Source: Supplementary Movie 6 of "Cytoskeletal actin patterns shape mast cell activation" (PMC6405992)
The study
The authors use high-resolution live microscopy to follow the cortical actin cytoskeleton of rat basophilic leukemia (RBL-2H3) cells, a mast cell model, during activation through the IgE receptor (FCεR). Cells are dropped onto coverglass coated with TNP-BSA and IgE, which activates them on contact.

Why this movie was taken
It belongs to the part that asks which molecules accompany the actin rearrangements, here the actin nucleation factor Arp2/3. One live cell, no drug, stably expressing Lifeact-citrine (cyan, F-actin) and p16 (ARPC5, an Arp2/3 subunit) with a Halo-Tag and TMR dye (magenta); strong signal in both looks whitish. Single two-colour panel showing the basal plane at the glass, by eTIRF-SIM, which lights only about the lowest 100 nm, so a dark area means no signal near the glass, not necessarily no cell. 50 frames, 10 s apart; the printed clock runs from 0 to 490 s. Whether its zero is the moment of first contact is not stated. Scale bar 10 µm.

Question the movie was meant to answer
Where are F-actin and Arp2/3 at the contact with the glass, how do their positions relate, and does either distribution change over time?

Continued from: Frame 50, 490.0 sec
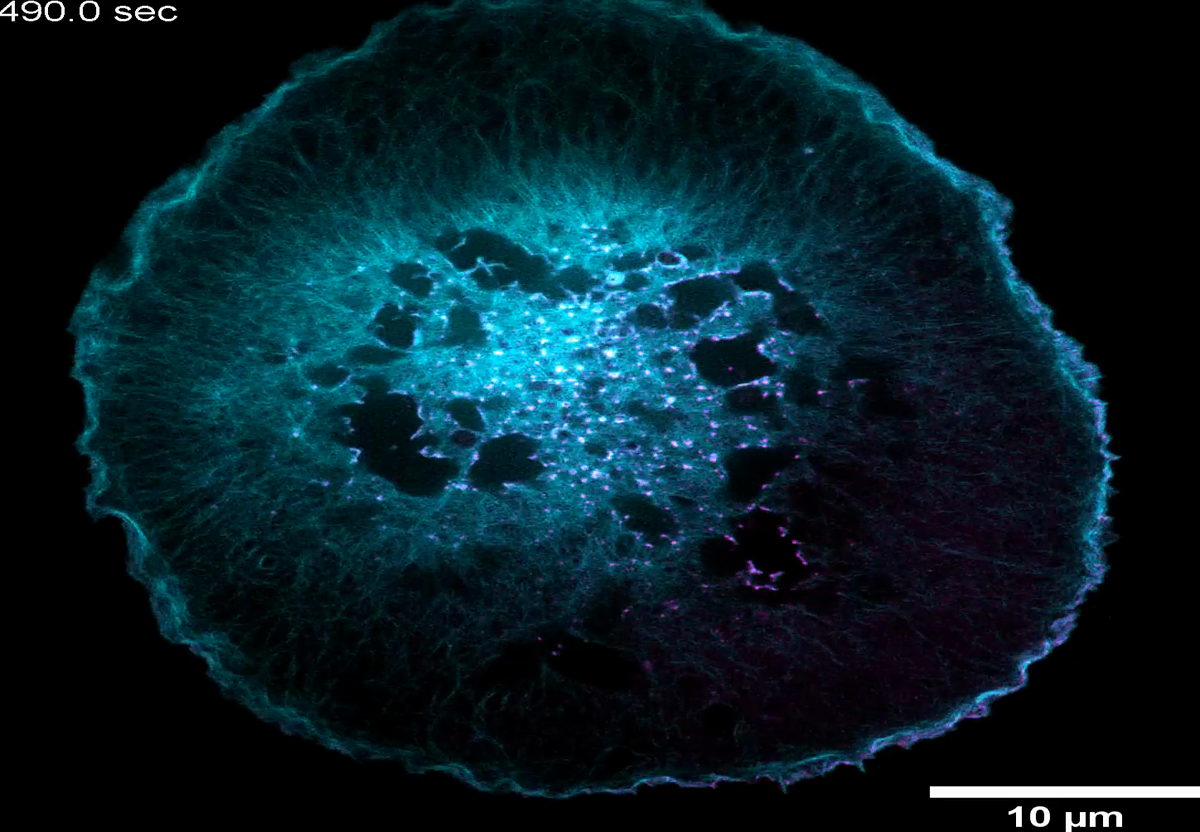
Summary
This mast-cell-like cell, already spread on an IgE-receptor-activating surface, rebuilds the basal cortex across its cleared centre while dismantling the outer ring over 490 s. At 0 s, F-actin forms a broad ring with Arp2/3 patches along its inner part, around a centre holding p16 puncta but almost no filaments. By 140 s the lower and right inner borders advance 4–6 µm over p16-rich areas while the left patches dissolve. Between 160 and 210 s actin fills the upper sector, where puncta are few, and p16 gathers there from 220 to 260 s. From about 280 to 350 s, double-positive strands and rims divide the clearing into holes. The two sides meet at about 400 s, and central actin rises steadily to become the densest by 490 s. Some holes close; others merge after strands break. Puncta and mesh hold their positions throughout, so the cortex shifts by local assembly and disassembly, not by visible inward flow. In HeLa cells, Arp2/3 drives similar actin rings and star-like foci without myosin [PMC5316839]. In cytotoxic T cells, cortical actin returns after granule release [PMC6162341]; refilling here may likewise end a secretory phase, but release was not imaged.

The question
Largely answered for position, not for cause. F-actin and Arp2/3 share parts of the ruffled margin, most dense puncta, small rings and many hole rims, but are not interchangeable: radial ring fibres and the parallel filaments crossing the centre carry little p16, and central puncta (0 and 140 s) carry only faint Lifeact, thin actin or bleed-through. Both distributions clearly change, shifting from ring to centre (compare 0, 280 and 490 s). Their order varies: p16 is in place before the dense mesh across much of the lower and central area (0–140 s and 350–490 s), rises together with actin on new strands (320–350 s), and follows it by about a minute in the upper sector (160–260 s). Because p16 marks position, not activity, one unperturbed cell cannot show that Arp2/3 causes the rearrangement. Bleaching and focus also limit intensity comparisons.

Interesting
First, central Arp2/3 puncta wait in place until the mesh reaches them, whereas lower-right clumps carry F-actin but never gain a mesh. They could be complexes awaiting activators, or bound to endocytic membrane. The pattern is clear, the meaning uncertain. Imaging N-WASP, WAVE or clathrin with p16, and adding CK-666, would test this.

Second, double-positive rims surround holes that close (left-central, by about 400 s) or merge (lower left, at about 420 s). In endothelial cells, WAVE gathers on saddle-shaped membrane at transcellular holes, whose closure needs Arp2/3 [PMC8185649]; something similar may reseal cortex here against tension. I am fairly sure of both fates, but not whether membrane lifts or a vesicle or granule lies there. A membrane dye, granule-release reporter and myosin inhibition would help.

Third, actin accumulates centrally from about 390 s while the outer ring dims all along, without any measurable inward movement (below about 0.1 µm/min for the visible texture in the lower front, left ring and late centre). Local assembly with outer disassembly fits best; a smooth, featureless pool could still flow unseen. Actin speckle tracking or photoactivation, with formin or Arp2/3 inhibition, would test this.

